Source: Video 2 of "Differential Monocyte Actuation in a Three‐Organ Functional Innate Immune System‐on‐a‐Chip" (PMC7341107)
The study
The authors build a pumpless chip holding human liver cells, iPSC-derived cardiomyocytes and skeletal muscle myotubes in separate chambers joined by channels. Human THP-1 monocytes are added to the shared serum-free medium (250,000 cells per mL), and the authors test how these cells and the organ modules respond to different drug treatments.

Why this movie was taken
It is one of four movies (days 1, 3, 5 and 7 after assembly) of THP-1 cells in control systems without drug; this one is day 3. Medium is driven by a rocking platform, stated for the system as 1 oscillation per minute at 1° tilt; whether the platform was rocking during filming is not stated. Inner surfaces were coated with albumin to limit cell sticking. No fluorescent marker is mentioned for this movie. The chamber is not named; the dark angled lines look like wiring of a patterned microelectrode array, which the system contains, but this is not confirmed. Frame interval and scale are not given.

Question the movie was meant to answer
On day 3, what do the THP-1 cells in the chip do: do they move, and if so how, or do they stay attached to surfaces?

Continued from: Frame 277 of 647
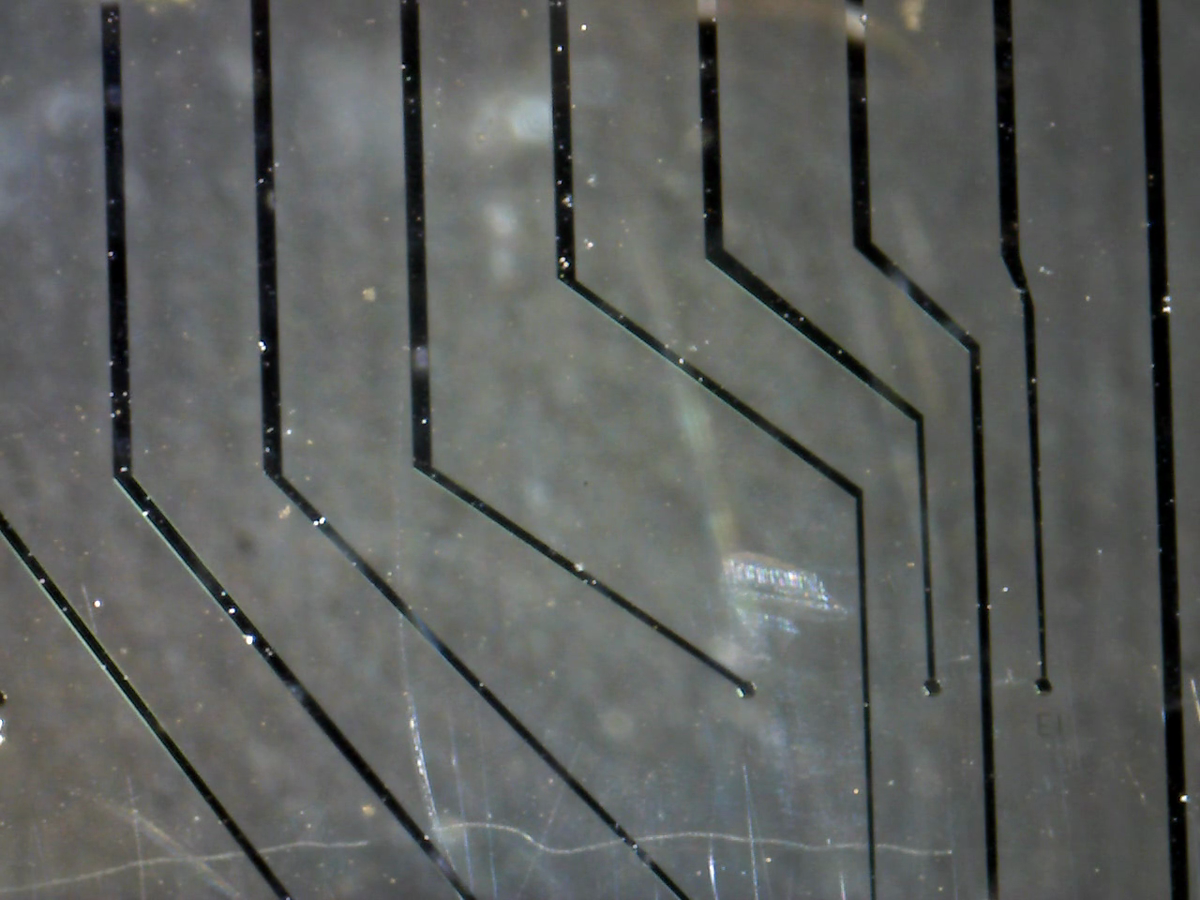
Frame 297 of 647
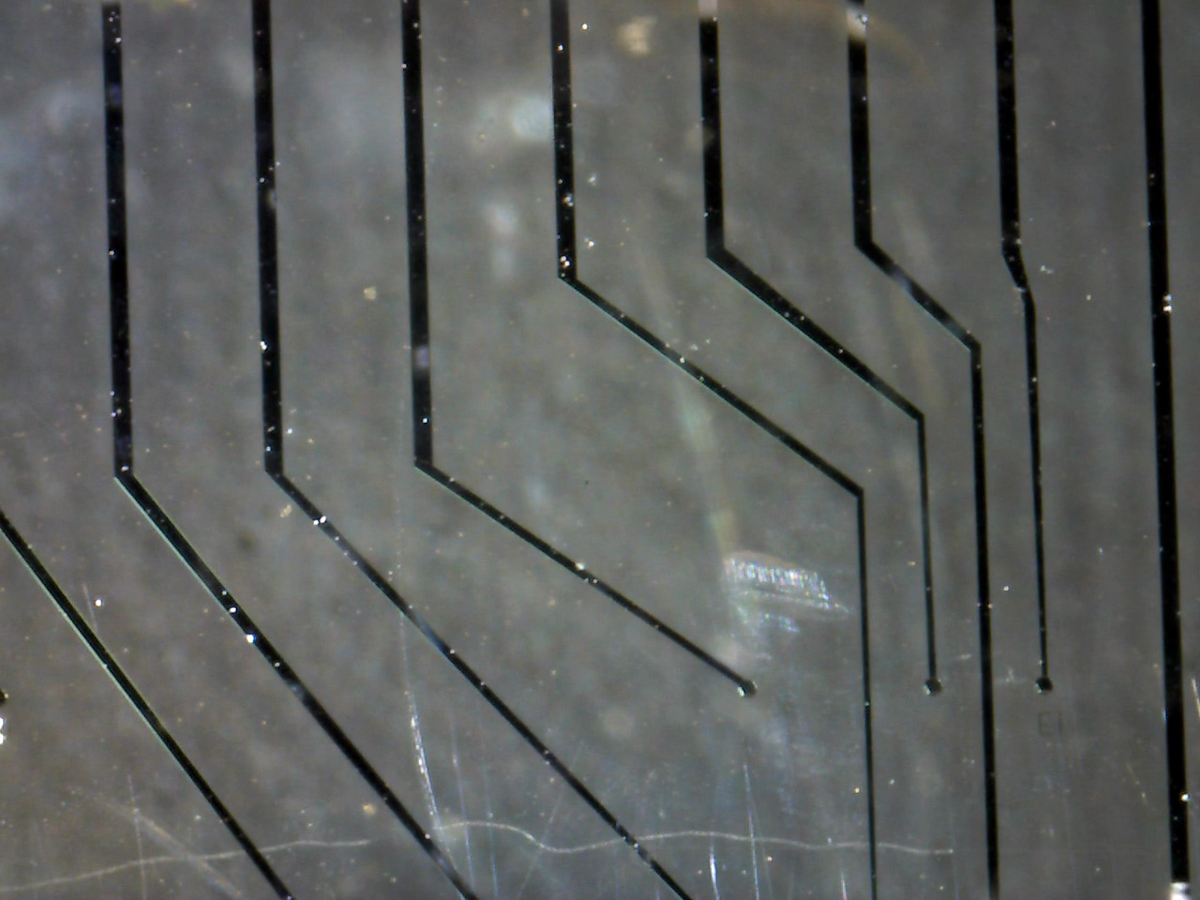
The return flow keeps strengthening and drives the aggregate, probably clustered THP-1 cells, back across the sixth and then the fifth track. Apart from stutters caused by repeated images, it speeds up, and the small points, probably single cells, speed up with it. Its apparent pause at a track comes from contrast, because it shows best while over the dark metal. Nothing holds it, consistent with albumin limiting adhesion.

In the last frame another bright clump appears on the outermost track near the opposite edge. It is probably a new arrival, since the second returning aggregate had already gone further inward before it slipped from view; its own direction cannot yet be read.

The cluster at the fourth track's bend stays put, and the bright point on the lower diagonal keeps its place, still tipped with the flow. The small body beside the second bend also holds. If cellular, these resist the return flow without visible crawling or spreading.

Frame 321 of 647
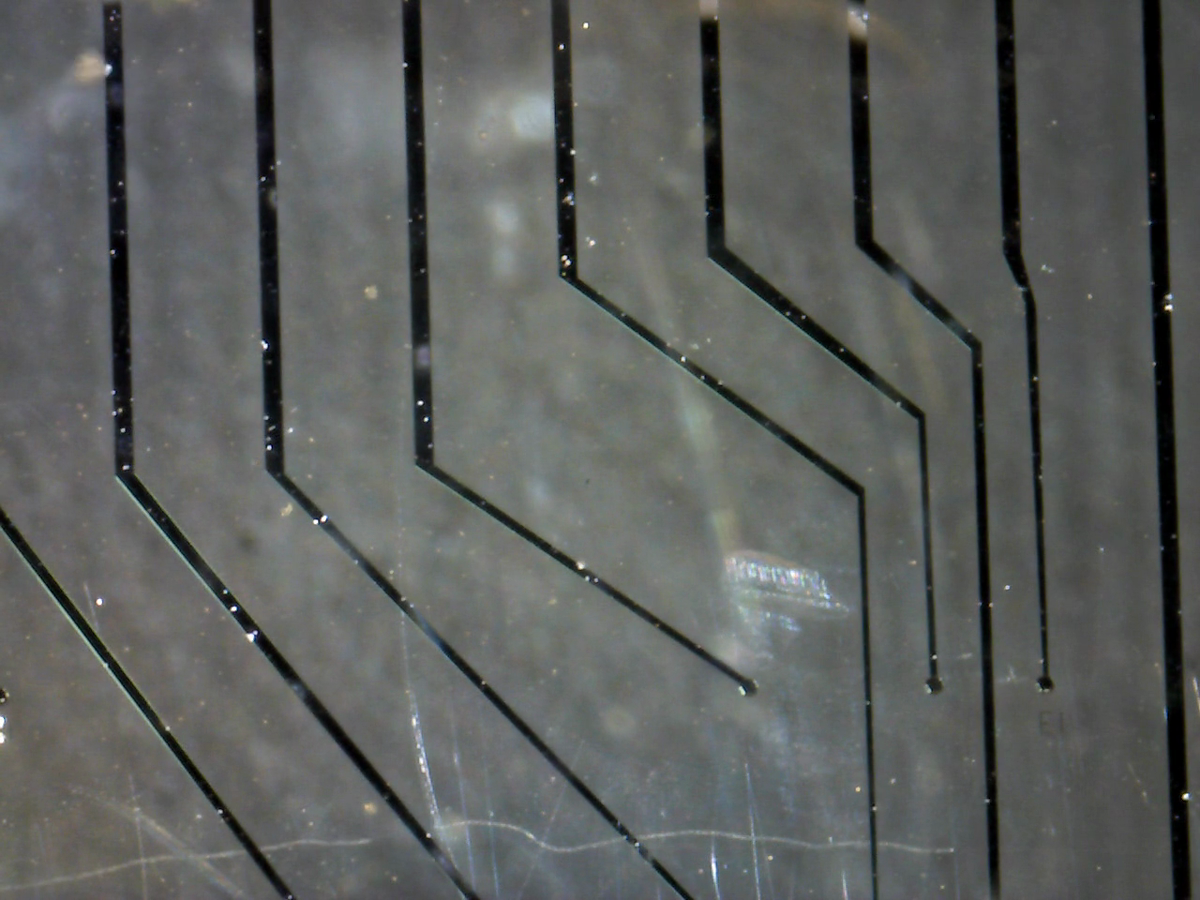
The strengthening return flow carries the aggregate, probably clustered THP-1 cells, across nearly the whole field: it passes the fourth, third and second tracks and reaches the first, speeding up as it goes. The new clump whose direction was unread also moves back before leaving across the lower edge. Small points, probably single cells, drift the same way and quicken too, so one chamber-wide flow is carrying all of them. The aggregate stays compact and never stops, so it neither adheres nor visibly breaks up.

A retained body now lets go. The small one that had been resting beside the second track's bend since before the turn leaves near frame 319 and moves off with the return flow. It had held for about 160 frames and detached once the return flow was about as fast as the flow that brought it. Its hold was therefore weak: a light contact with the floor, or a bond that shear could break.

The cluster by the fourth track's bend stays fixed, and the bright point on the lower diagonal keeps its place.

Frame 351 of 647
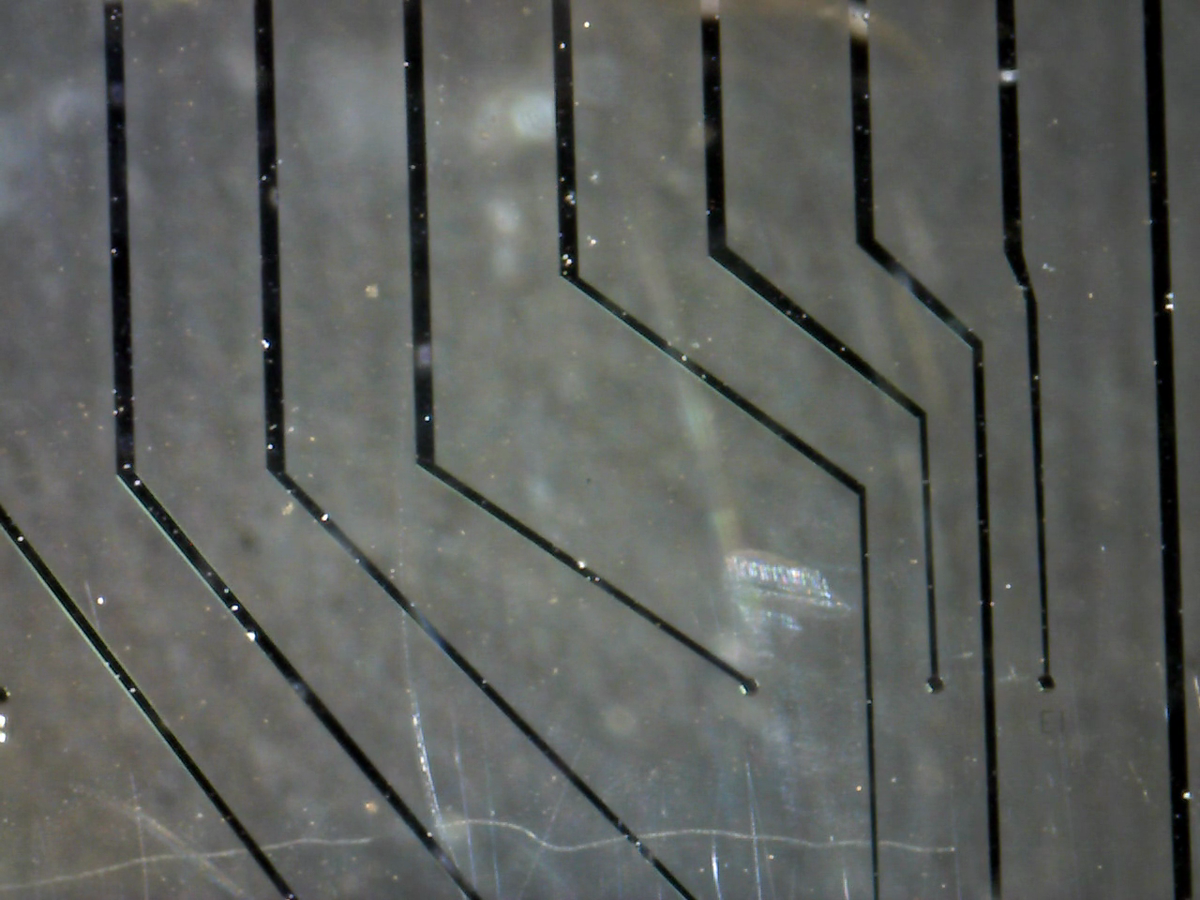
The strong return flow carries the main aggregate, probably clustered THP-1 cells, past the first track and out of the field early in this interval. It has now crossed the whole view in the return direction without lodging, so the cells in this clump remain in suspension on day 3.

Two more aggregates follow from the return-flow side. One runs along the upper edge from the outermost track past the sixth, at a pace similar to the one that left. The other, a little lower, shows on the outermost track and then on the seventh, so it is moving back as well. The small body that detached beside the second bend is still drifting away with the flow and has not settled again.

The cluster at the fourth track's bend stays rigid under sustained return flow, and the bright point on the lower diagonal keeps its place, still tipped. If cellular, they remain retained with no visible crawling or spreading.

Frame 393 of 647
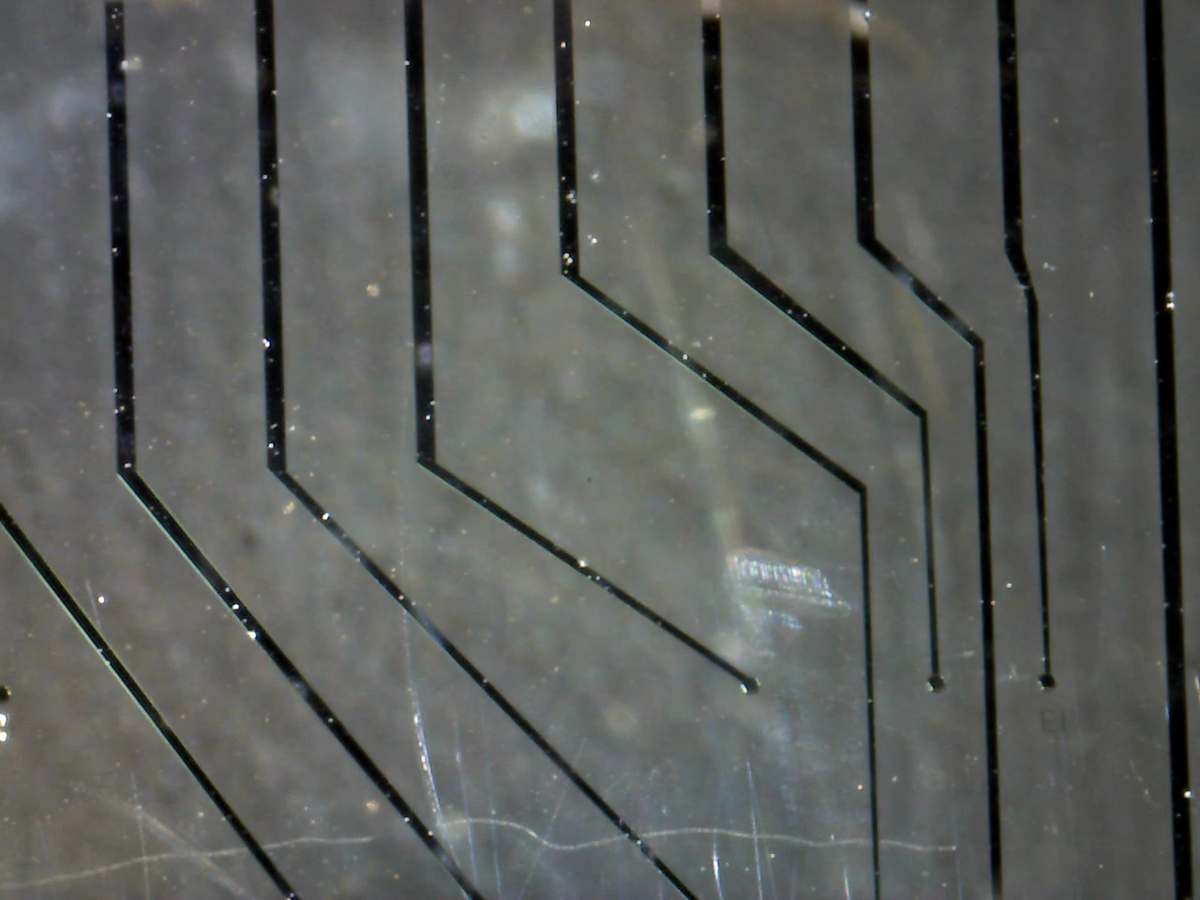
The return flow passes its peak and begins to ease, carrying three aggregates, probably clustered THP-1 cells. Two travel near the upper edge: the leading one crosses to just past the first track, while the one behind it, a little lower, goes from the seventh track to between the third and the second. A third enters mid-field from the return side and reaches just short of the fourth track's diagonal. All three move the same way, the two followed most closely slow by about a quarter, and the small points, probably single cells, slow over the same period. Surface rubbing would hardly synchronise such distant bodies, so the medium itself is slowing.

The central aggregate travels somewhat faster than the two near the edge, and all three far outpace the small bodies. Particles at different depths or distances from a wall sit in different parts of the velocity profile, which probably explains both.

The cluster at the fourth track's bend stays fixed, and the bright point on the lower diagonal keeps its place without visible spreading or crawling. No moving aggregate is captured.

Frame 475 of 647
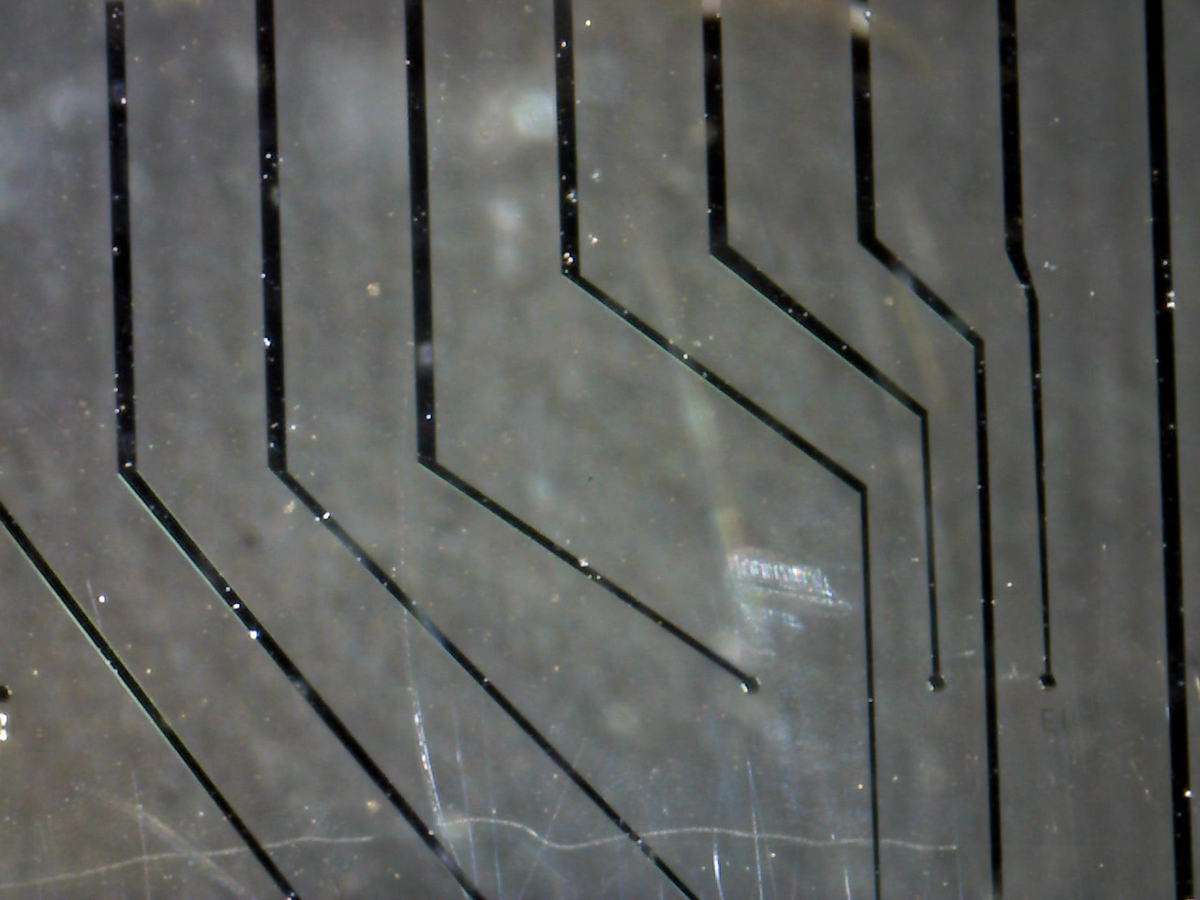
The return flow is dying away. It carries the central aggregate, probably clustered THP-1 cells, out of the field at an ever slower pace: from the fourth track to the first, its distance per frame falls to about half. The two upper clumps leave as well. The small points, probably single cells, slow across the whole field, so a waning flow explains the deceleration. The central path also bends, because sideways drift hardly changes; curved streamlines here would do this.

Another aggregate enters from the return side, slows much more sharply, and stops between the fifth and sixth tracks near frame 473. A small body stops beside the first track at about the same time. Their neighbours are still drifting, so these two have probably touched the floor, where the weakened flow can no longer push them.

The central clump crosses the first track's bend, close to retained points, without lodging. The cluster at the fourth track's bend stays fixed, and the bright diagonal point keeps its place without visible crawling or spreading.

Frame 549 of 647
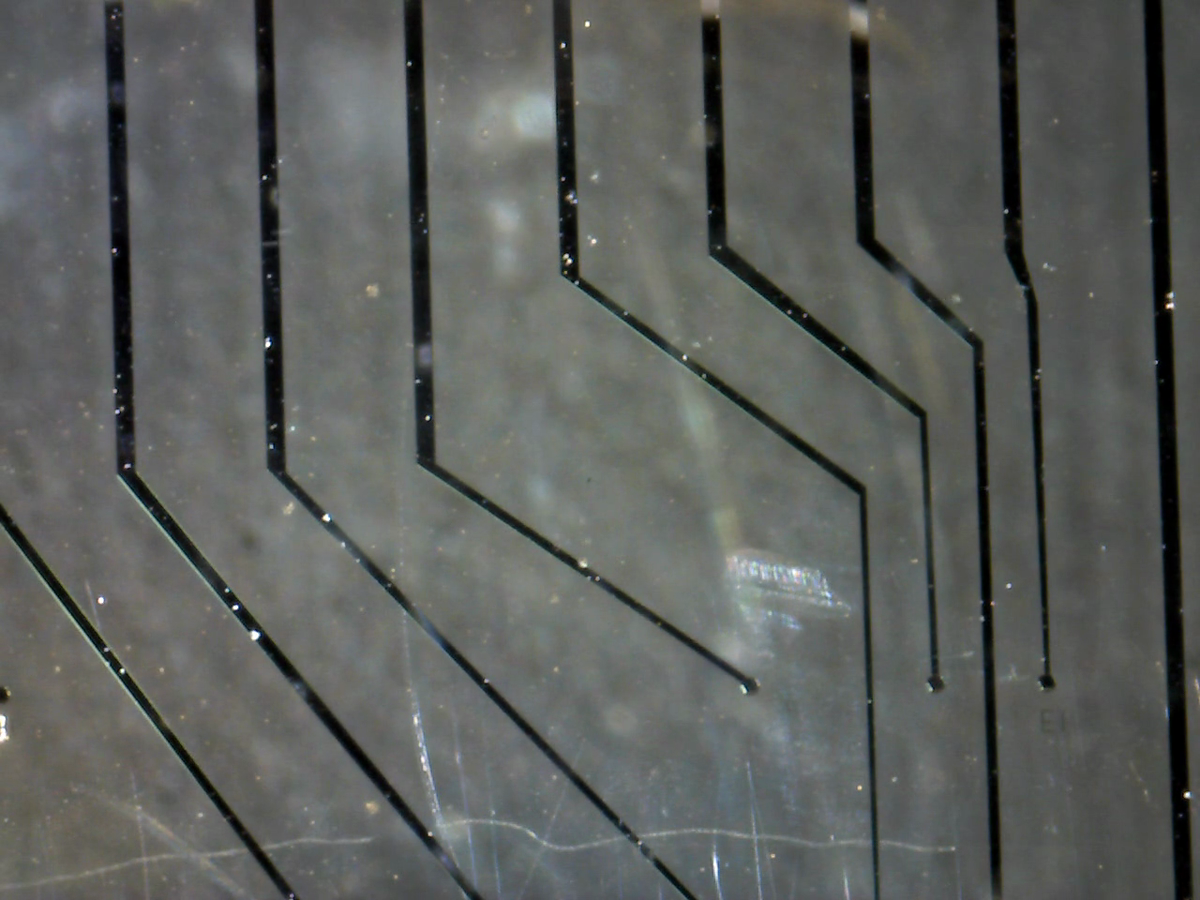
The medium flow stops near frame 511 and turns a second time. Small points across the field, probably single THP-1 cells, slow together, stand still for about 20 frames and then drift outward again. The second turn comes about 300 frames after the first, as regular rocking would give.

The aggregate resting between the fifth and sixth tracks stays put through the turn, then comes loose near frame 523 and moves off outward, gathering speed. It had only settled: a weak flow was enough to lift it. The small body beside the first track does not follow yet, so it is held more firmly. The bright point on the lower diagonal and the bright pair on the second track tip back toward the outward side without leaving their places, as loosely tethered bodies would; the cluster at the fourth track's bend does not shift.

A pair of faint streaks crosses the first and then the second track, also outward but far faster than the small bodies. They may be bodies in quicker medium higher in the channel, or a reflection. No other large clump crosses.

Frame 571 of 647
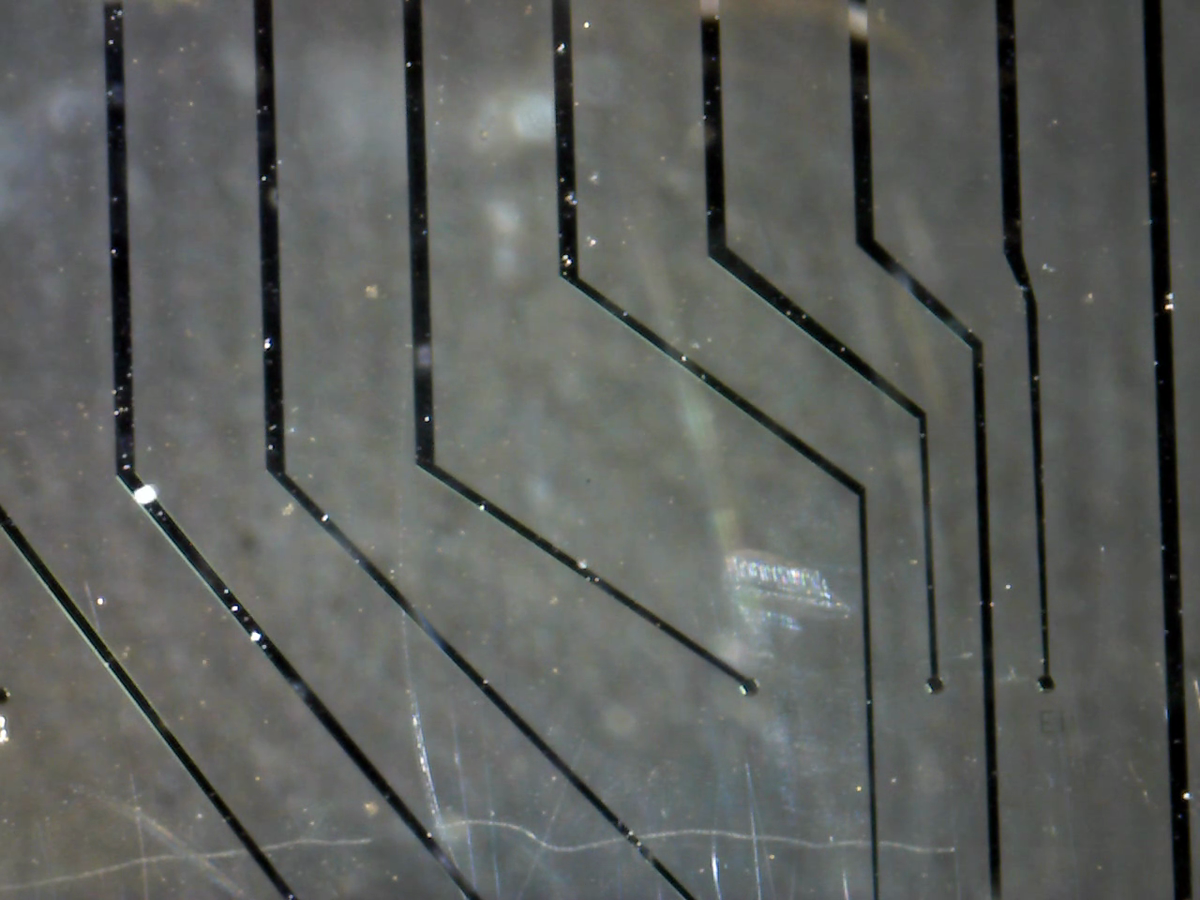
The outward flow is rebuilding after the second turn and brings a large aggregate back into view, probably clustered THP-1 cells. It enters where the central clump went out and travels along almost the same line to the first track's bend, with similar size and brightness, so it is probably the same clump brought back. Across the field, the aggregate that had settled between the fifth and sixth tracks keeps moving outward and nears the outermost track. The small points, probably single cells, roughly double their speed. Two reversals strengthen the case that the platform was rocking, with suspended monocytes shuttled passively back and forth over the same ground.

The small body beside the first track still does not move, although everything around it does. It now resists a flow that has already lifted the larger clump, which suggests a real, if weak, attachment or a hold on an uneven surface.

The cluster at the fourth track's bend and the bright diagonal point keep their places without visible spreading or crawling.

